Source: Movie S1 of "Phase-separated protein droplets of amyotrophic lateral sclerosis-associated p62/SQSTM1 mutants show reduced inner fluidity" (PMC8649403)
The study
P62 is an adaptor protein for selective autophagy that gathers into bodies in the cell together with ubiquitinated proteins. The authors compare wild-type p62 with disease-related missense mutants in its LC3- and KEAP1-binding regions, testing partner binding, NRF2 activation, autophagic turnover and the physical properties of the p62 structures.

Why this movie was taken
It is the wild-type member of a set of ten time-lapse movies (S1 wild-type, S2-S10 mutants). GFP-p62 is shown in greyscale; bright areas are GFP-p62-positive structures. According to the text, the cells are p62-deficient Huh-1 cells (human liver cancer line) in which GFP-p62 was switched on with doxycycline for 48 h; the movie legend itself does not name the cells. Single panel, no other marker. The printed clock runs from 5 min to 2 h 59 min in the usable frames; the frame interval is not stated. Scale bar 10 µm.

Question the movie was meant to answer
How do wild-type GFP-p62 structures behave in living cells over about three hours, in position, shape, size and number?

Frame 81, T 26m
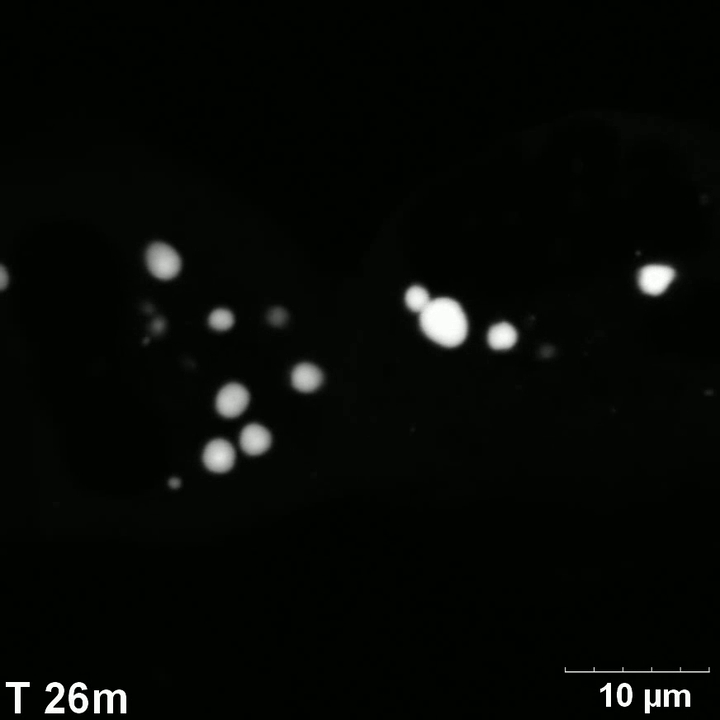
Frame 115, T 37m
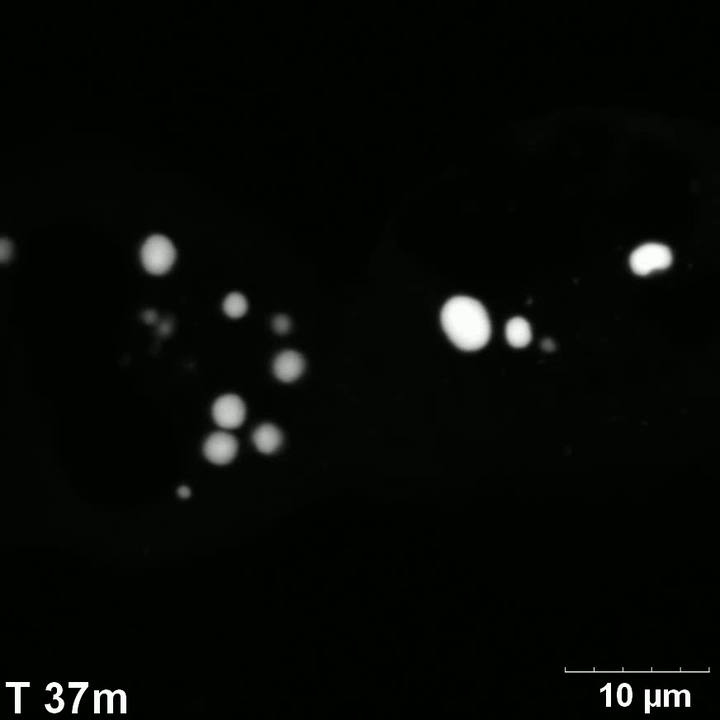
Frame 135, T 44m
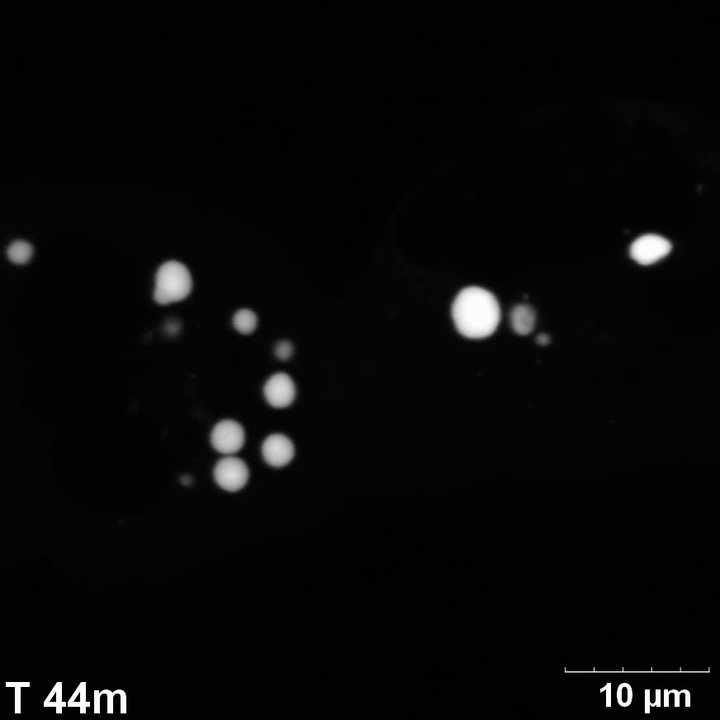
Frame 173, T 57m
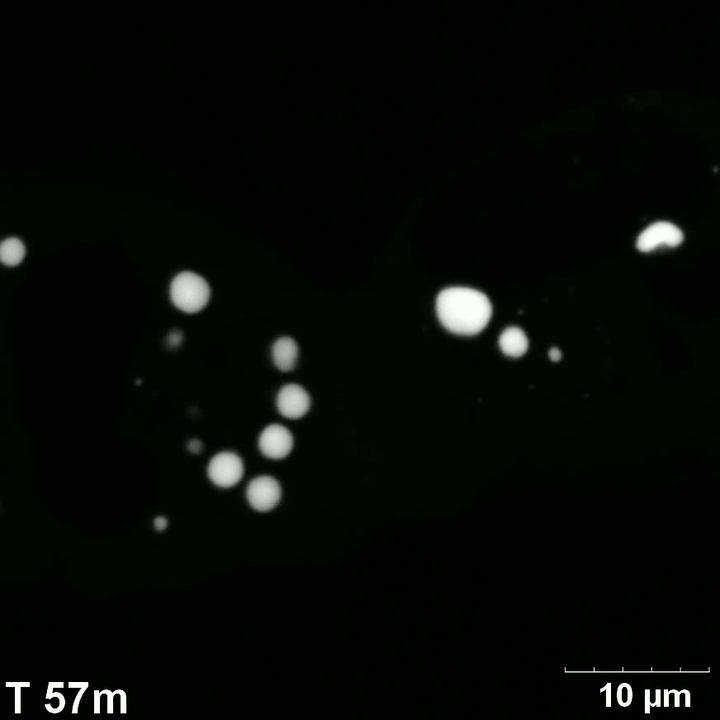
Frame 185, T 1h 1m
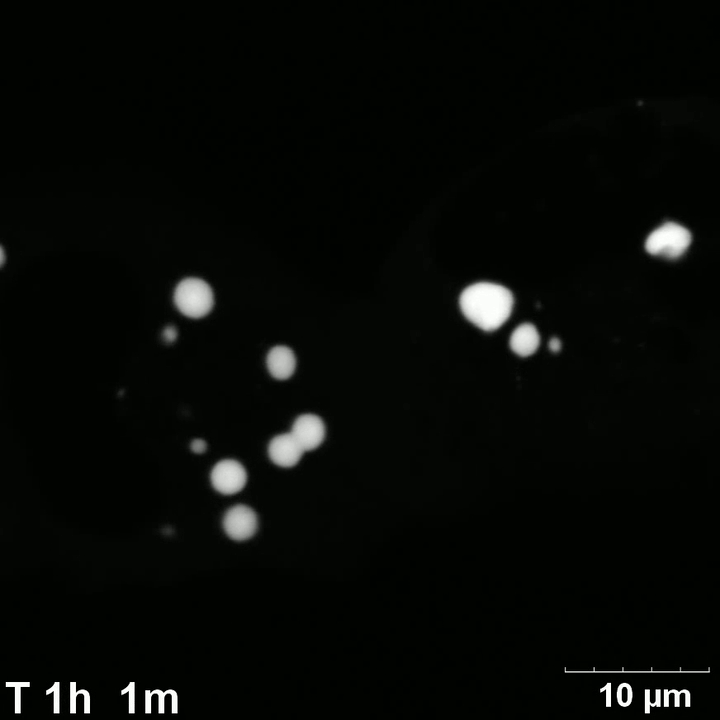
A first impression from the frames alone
The same p62 body takes in its second companion far more slowly than its first, suggesting stiffening with age or obstruction. Seen: the first companion goes from contact with an oval body (26 min) through neck and teardrop to a smooth oval by ~35 min, under 10 minutes. The second, linked by ~1h39m, leaves a bean and then a notched lobe until ~2h12m, about half an hour. Established: viscous rounding time grows with size, in proportion to length for constant viscosity and tension. Inference: the bodies are only modestly larger the second time, so size alone probably does not explain a several-fold delay. Ageing of the p62-ubiquitin network, a stiffer or inclusion-bearing companion, or outside deformation could. Other late mergers (2h12-2h26m in the neighbouring cell) take ~14 min, so any slowing may belong to this body. n is one pair of events.

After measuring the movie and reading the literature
A p62 droplet's slower second merger, cause untested
In one pair of events, a p62 droplet took two to three times longer to absorb its second neighbour than its first, but seven mergers in the movie show no consistent slowing with time, so stiffening with age is not shown.

The tests that would decide the claim could not be run: repeated bleaching of the same body, 3D imaging, and more bodies with two clean mergers. What follows rests on one body and one pair of events, with seven wild-type mergers for context.

p62 bodies behave as slow liquids or soft gels: when two touch, surface tension should draw them into one round body, taking longer for larger bodies. The claim is that one body absorbed its second companion several times more slowly than its first, suggesting stiffening.

The slowing is seen, but is smaller than stated. Neck closing took about 2 min and then 5-7 min; aspect-ratio time constants were 4.2-4.6 and 10-12 min. The second companion was 1.3 times wider, leaving a size-corrected slowing of about 2-2.7-fold. The original comparison used unequal endpoints: the first product was still oval at 37 min, and to AR 1.2 the times differ only 1.6-fold.

The late notched lobe is not all unfinished fusion. By 121-123 min the body was near AR 1.15 with no measurable notch; at 127.7 min it elongated again with a small notch, which was gone about 2 min later, and it was round at 135.7 min. This speaks against a rigid body, but only weakly: small notches heal faster than large lobes, and rotation in a single plane could hide one.

Other mergers do not settle it. The second merger has the slowest neck closing per micrometre of seven (and by median), and the three slowest by that measure all come after 78 min, which goes against my reading. By aspect ratio, however, the slowest for its size is an early merger at 7 min, and a large one at 131 min is not slow. The trends point opposite ways and neither is significant (rho 0.54, p 0.22; rho -0.32, p 0.48). A modest trend cannot be excluded. The body was also more often elongated late than early (55% against 8% of frames above AR 1.2), which fits either outside forces or poorer rounding. Three mutant movies gave no second same-body pair.

The source paper says only that bodies occasionally fuse, and plots circularity, size and FRAP. Slow, gel-like fusing p62 bodies were already described by the group; size scaling and ageing are known for other condensates; cellular forces are named in a later p62 study. What remains is the timing of one pair.

My reading is ordinary variation in slow coalescence, with deformation, tilt, companion composition and ageing all untested.

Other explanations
1. Stiffening of this body with age, about 12%. For: slowest neck of 7; neck trend positive (not significant); more elongated late than early (55% against 8% of frames above AR 1.2). Against: AR trend negative; J at 131 min, in the other cell, is not slow by AR; rounding at 132-136 min. Untested: repeat FRAP.
2. A companion of different composition or with inclusions, about 10%. For: faint dark specks travel with the companion into the lobe. Against: specks remain later without preventing rounding at 404-410. Composition unmeasured.
3. Projection, tilt or focus, about 13%. For: the companion dimmed and looked smaller at about 71 min (mean 140, 381 px) than before and after, so it moves in z; G's partner was dim during contact. Against: the neck of the second merger closes smoothly, with area close to the sum of the parts. Untested: 3D data.

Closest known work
PMC7782522 (opened; nearest): same group and cell line; GFP-p62 bodies are spherical, occasionally fuse, FRAP about 9.2 min, called gels. Same: slow, fusing, gel-like bodies. Left as new: only timing of two successive mergers of one body (n=1 pair).
PMC13270050 (opened): Ser403 phosphorylation lowers fluidity and raises effective surface tension of p62 bodies in Huh-1 cells, and it notes that active forces in living cells may modulate condensate behaviour. Differs: fluctuations and FRAP, not successive mergers.
PMC8514506 (opened): fusion time proportional to radius; cites PGL-3 droplets whose relaxation time grows over 45 h. Differs: in vitro, not p62.
PMC5939046 (abstract only): p62 droplets fuse and recover after bleaching.
PMC11788481 (abstract only): simulated slow or arrested coalescence.
Papers were read around search words, so 'not reported' means not in those passages.

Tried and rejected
Contact time from the first area jump: rejected, because it flickers with blur and threshold before necking and gives bad fits; replaced by relative neck depth. E and the triple merger: tracking fails when a third body touches. D was not tracked. G gave tracking failures at threshold 80; A was measurable in only one setting. S2 and S6 fits: one threshold, exploratory. S9 automated contacts were mostly touching pairs, not completed mergers, and were not fitted. Two script failures gave no data.

